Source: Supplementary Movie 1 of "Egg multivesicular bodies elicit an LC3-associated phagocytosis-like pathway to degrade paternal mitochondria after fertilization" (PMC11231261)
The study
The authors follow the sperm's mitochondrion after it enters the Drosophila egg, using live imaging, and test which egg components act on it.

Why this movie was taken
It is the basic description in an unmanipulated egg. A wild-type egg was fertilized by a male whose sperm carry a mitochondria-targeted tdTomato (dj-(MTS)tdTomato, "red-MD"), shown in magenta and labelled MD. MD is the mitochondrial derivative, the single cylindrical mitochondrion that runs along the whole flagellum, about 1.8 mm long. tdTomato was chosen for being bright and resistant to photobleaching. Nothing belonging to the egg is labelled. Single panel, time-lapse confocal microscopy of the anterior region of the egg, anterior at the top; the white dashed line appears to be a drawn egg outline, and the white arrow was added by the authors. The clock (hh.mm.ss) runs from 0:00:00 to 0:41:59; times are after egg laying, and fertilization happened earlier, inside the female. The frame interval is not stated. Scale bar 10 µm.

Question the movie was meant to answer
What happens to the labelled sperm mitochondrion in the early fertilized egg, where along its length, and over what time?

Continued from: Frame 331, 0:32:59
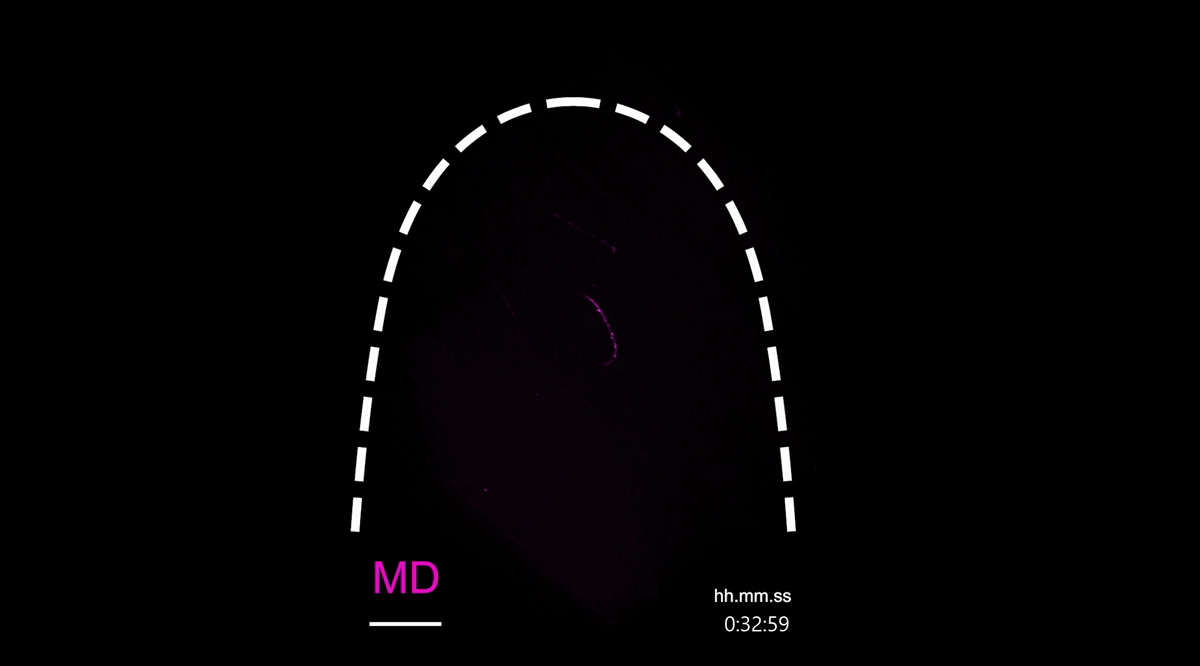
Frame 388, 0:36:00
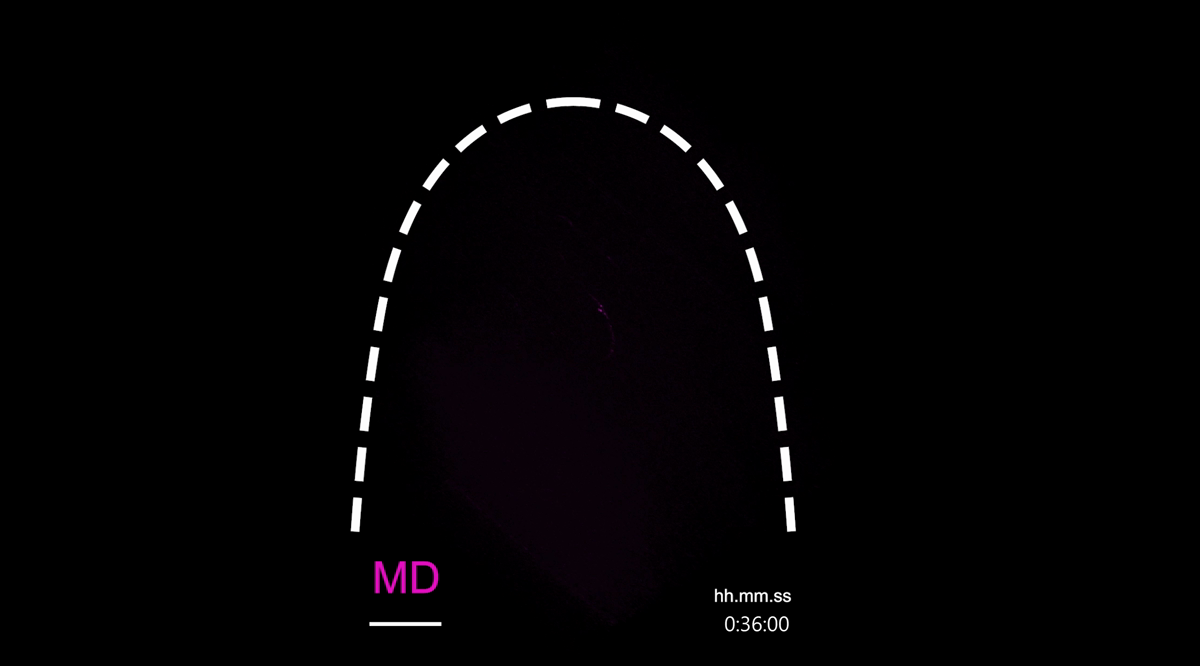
The last bright stretch of the MD has gone from knotted but connected to a faint row of grains within three minutes, losing nearly three quarters of the signal it still had. This ends a long decline: the stretch had been thinning since about nine minutes, so most of its matrix tdTomato was gone before it knotted, and only the remainder was lost now. The final fall is nonetheless steeper than any single step in the arrowed loop, so late stretches may be cleared faster or a shift in depth may add to the drop. The loss is uneven: two or three knots near the anterior end stay clearly brighter, while knots toward the hook, similarly bright before, are now barely visible. Uniform bleaching would not single out neighbours this way, though a tilt of the tail could. The grains still follow the original arc, again suggesting that something unlabelled holds them in line.

The anterior strand is reduced to a short faint piece and a speck, and the strand across from the bright stretch has almost vanished. The posterior speck is also gone, so its identity stays unresolved. The egg's faint background glow is little changed, which makes a general loss of detection unlikely.

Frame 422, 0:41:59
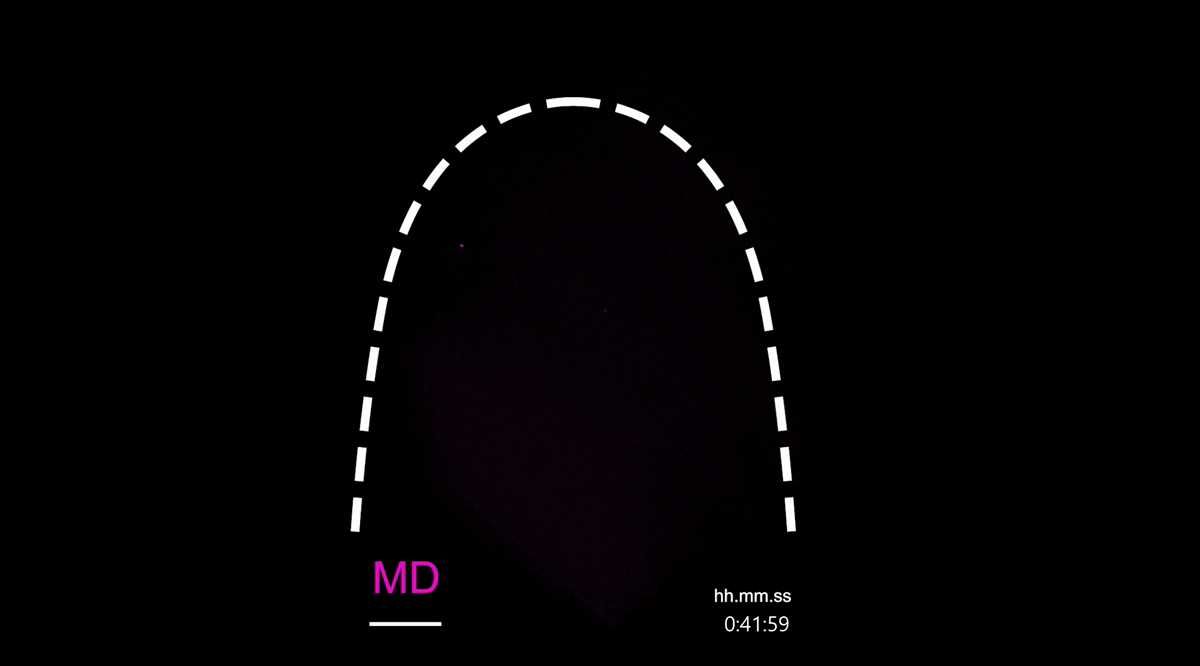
The egg has now cleared nearly all visible MD signal from this region. The grainy arc seen at 36 minutes disappeared by 38:59, leaving one clear knot within about a micron of its brightest grains. That knot then dimmed without moving by 41:59, as expected of a fragment losing matrix tdTomato or being degraded where it lies, though a small change in depth could contribute.

A compact bright spot has appeared near the lateral edge, about 20 µm away, where nothing was visible three minutes earlier. Lone specks have come and gone at single time points since early in the movie, so it may be a drifting MD remnant or an unrelated particle. The better evidence against bleaching alone is that strands imaged together lost signal at very different times.

Across the movie, the MD was lost region by region within about 40 minutes. The arrowed loop beaded, budded to the side and then faded; the long segment thinned while smooth, and its last stretch knotted only near the end. Vesicle-driven degradation fits this, but the vesicles are unlabelled, lost matrix signal does not prove the membranes are gone, and much of the tail was never in view.

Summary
The Drosophila sperm brings its giant mitochondrion (MD) into the egg, and the egg dismantles it within the 42 minutes filmed. At 0:00:00 the visible loops are mostly smooth and continuous. By 0:05:59 one limb has dimmed, though depth may contribute. From 0:08:59 the two brightest stretches change in different ways. The arrowed loop becomes beaded with little loss of signal. By 0:14:59 small buds of MD bulge sideways from it beside and just anterior to the arrow; they stay about 2 µm apart while the strand beneath them fades, and clear gaps are present by 0:23:59. The long posterior segment instead thins while smooth, losing about 40% of its signal per length near the turn between 0:05:59 and 0:11:59. Its far end becomes granular, and its last bright stretch becomes knotted only at 0:32:59 and a faint row of grains at 0:36:00. By 0:41:59 only a few specks remain.

In earlier work, mutations in endocytic and autophagic genes slow this destruction (PMC11914606). In the study's Supplementary Movie 2, another egg with the same MD label, Rubicon-positive vesicles line the MD while it thins and fades on a similar schedule. Such vesicles probably act here too, but nothing maternal is labelled.

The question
The sperm mitochondrion thins, beads, sheds or gathers material into lateral buds, breaks up and loses nearly all its visible matrix tdTomato in the anterior egg by 0:41:59. The arrowed loop is beaded from 0:08:59, budded by 0:14:59 and gapped by 0:23:59; the long segment thins from about 0:08:59, while its last bright stretch beads around 0:26:59–0:32:59. The movie answers clearly what happens and roughly how fast in this region. It answers "where along its length" only partly: most of the 1.8 mm tail is never visible at once, head and tail ends are not identified, and strands leave the imaged depth. It shows one egg at three-minute intervals, never catches a bud leaving the tail, cannot show the mechanism, and loss of tdTomato does not prove that the membranes are gone.

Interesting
First, MD pieces appear to bud from the side of the flagellum. The two clearest buds keep their spacing and their side from 0:14:59 to 0:23:59 while the strand between them dims. MD material may be packaged into egg vesicles attached to the tail, rather than the tail simply being chopped. I am fairly confident of the lateral position, but not of what encloses the buds or whether they are released. Fast imaging of MD matrix with labelled vesicle membranes would test this.

Second, two stretches of one mitochondrion lose signal in different orders. The loop beads at almost full signal and then fades; the long segment loses more than half of its signal before distinct knots appear. Its bright core is at the top of the display range, so the early loss is, if anything, underestimated. Degradation within an intact sheath and budding may be parallel routes, or the tail may differ along its length. I am fairly confident of the difference, though a depth shift could add to the thinning. Whole-depth stacks with unsaturated signal, a labelled sheath and a marked sperm head would test it.

Third, the final fade of the last stretch, by nearly three quarters in three minutes, is steeper than any step in the loop. Degradative capacity may rise with time, but a depth shift could mimic this, so my confidence is low. Measuring fading of tracked fragments in whole-depth stacks, alongside an acidification reporter, would test it.

